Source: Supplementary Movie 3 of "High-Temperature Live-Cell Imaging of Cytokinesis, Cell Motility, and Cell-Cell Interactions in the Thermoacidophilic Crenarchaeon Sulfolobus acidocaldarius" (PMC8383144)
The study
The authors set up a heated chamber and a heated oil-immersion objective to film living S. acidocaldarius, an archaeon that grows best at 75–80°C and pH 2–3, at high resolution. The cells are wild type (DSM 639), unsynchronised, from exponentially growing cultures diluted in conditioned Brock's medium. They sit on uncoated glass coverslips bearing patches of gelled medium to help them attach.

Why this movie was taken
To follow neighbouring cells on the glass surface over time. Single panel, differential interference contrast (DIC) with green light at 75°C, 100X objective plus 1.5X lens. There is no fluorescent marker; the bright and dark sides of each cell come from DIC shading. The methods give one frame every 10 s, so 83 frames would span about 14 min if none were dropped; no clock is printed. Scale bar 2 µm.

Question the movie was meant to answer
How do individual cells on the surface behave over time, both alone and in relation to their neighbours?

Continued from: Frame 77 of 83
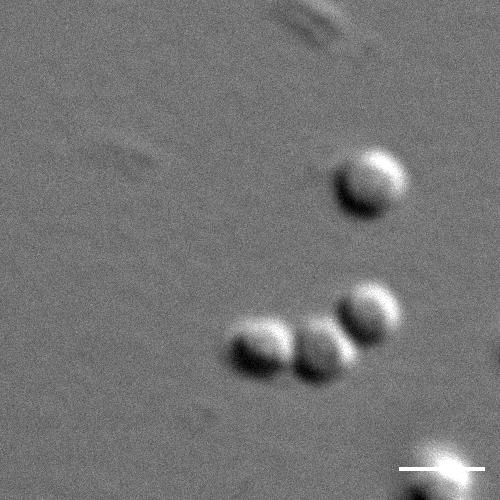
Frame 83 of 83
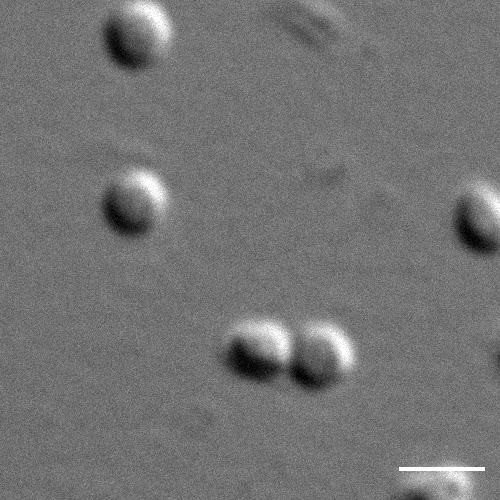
The chain has lost its outer cell within one 10 s interval, while the pointed cell and its round neighbour stay joined to the end. That pair has now lasted about 100 s, with centres near 1.4–1.5 µm and only about 0.2 µm of wobble. Its bond, probably pili or threads, therefore outlasted the outer one, though separate glass tethers remain possible. A blurred body below the pair at frame 78, perhaps the released cell, may be the sharp cell seen on the pointed cell's other side one frame later, after a step of almost 3 µm.

The scale-bar occupant was not lifting: the blurred body has left and a lower cell, probably the remaining daughter of the earlier split, is still in place, so another cell had passed over it.

The round cell above holds for 20 s, then moves about 2 µm; the left-hand cell pauses about 20 s before a similar step. No new division begins in this stretch: contacts form and break around the pointed cell, whose grip lasts throughout.

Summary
*Sulfolobus acidocaldarius* cells held the hot glass to very different degrees and formed mostly brief contacts, and at least one probably divided. One pointed cell, first seen in a joined pair at frame 1 (0 min), stayed anchored to frame 83 (about 13.7 min, if no frames were dropped), while most others paused, moved 1–3 µm per 10 s, or left. The movement is stop-and-go: about a third of the steps I could follow were under 0.2 µm and the root-mean-square step was about 1 µm, well below free diffusion. Twitching by retracting Aap pili, known in this species [PMC11178785], is the likeliest motor; DIC does not resolve the pili. The large scale-bar cell dented at about frame 56 (9.2 min), clefted, and lost its upper half by frame 69 (11.3 min), most probably a division. A notched body at frames 14–19 (2.2–3.0 min) also looked like a divider, but left view before parting. Most neighbours parted within 10–20 s, as after frame 36 (5.8 min). Some contacts lasted longer: the upper pair, from about 9.3 to 11.5 min, a visitor beside the dividing cell for about a minute, and the pointed cell with its round neighbour, from about 12 min to the end. A third cell made this a bending chain at 12.3–12.7 min, then left.

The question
The movie answers this partly. Individual cells range from firmly anchored to mobile, and anchoring can fail: several cells held for a minute or more and then left. Frames 1, 36, 51, 60 and 83 show the pointed cell holding while its surroundings change. Neighbours meet, separate and exchange partners; frame 51 shows an encounter that resembles division, frames 58–71 a longer association and its loss, frames 56–69 the probable division by the scale bar, and frames 73–83 attachment beside an anchor. Contact alone does not make cells stay. The 10 s gaps leave many identities uncertain, the dividing cell is partly out of view, and the movie cannot identify the adhesive structures, prove cell-to-cell bonds, or exclude flow, swimming or hindered diffusion for individual steps.

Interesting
Cell contacts may have two lifetimes: most end within 10–20 s, but a few last one to two minutes, and the upper pair and chain pivot while touching. This could mean flexible pili or threads sometimes engage. I am moderately sure the lifetimes differ, less sure of a bond. Faster tracking of wild-type and pilus mutants, with cell-sized beads as controls, would test it.

The pointed cell's extension faces the same way whenever visible, suggesting a tether under tension or envelope deformed by adhesion. I am confident of its persistence, but not its composition. Membrane and S-layer labelling, electron microscopy of the same cell, and gentle flow could test this.

One half of the probable divider kept its site while the other left. Division may thus produce one settled and one mobile cell, perhaps because the anchoring pili stay with one half; this is a guess from one partly visible event. Scoring many divisions for which daughter stays, with labelled pili, would test it.

Cells sometimes stop at faint marks already present at frame 1, but also leave them. The marks could be envelope residue, gel or glass defects that weakly favour attachment; my confidence is low. Dwell times on marked and unmarked glass, plus S-layer and lipid staining, could distinguish these.

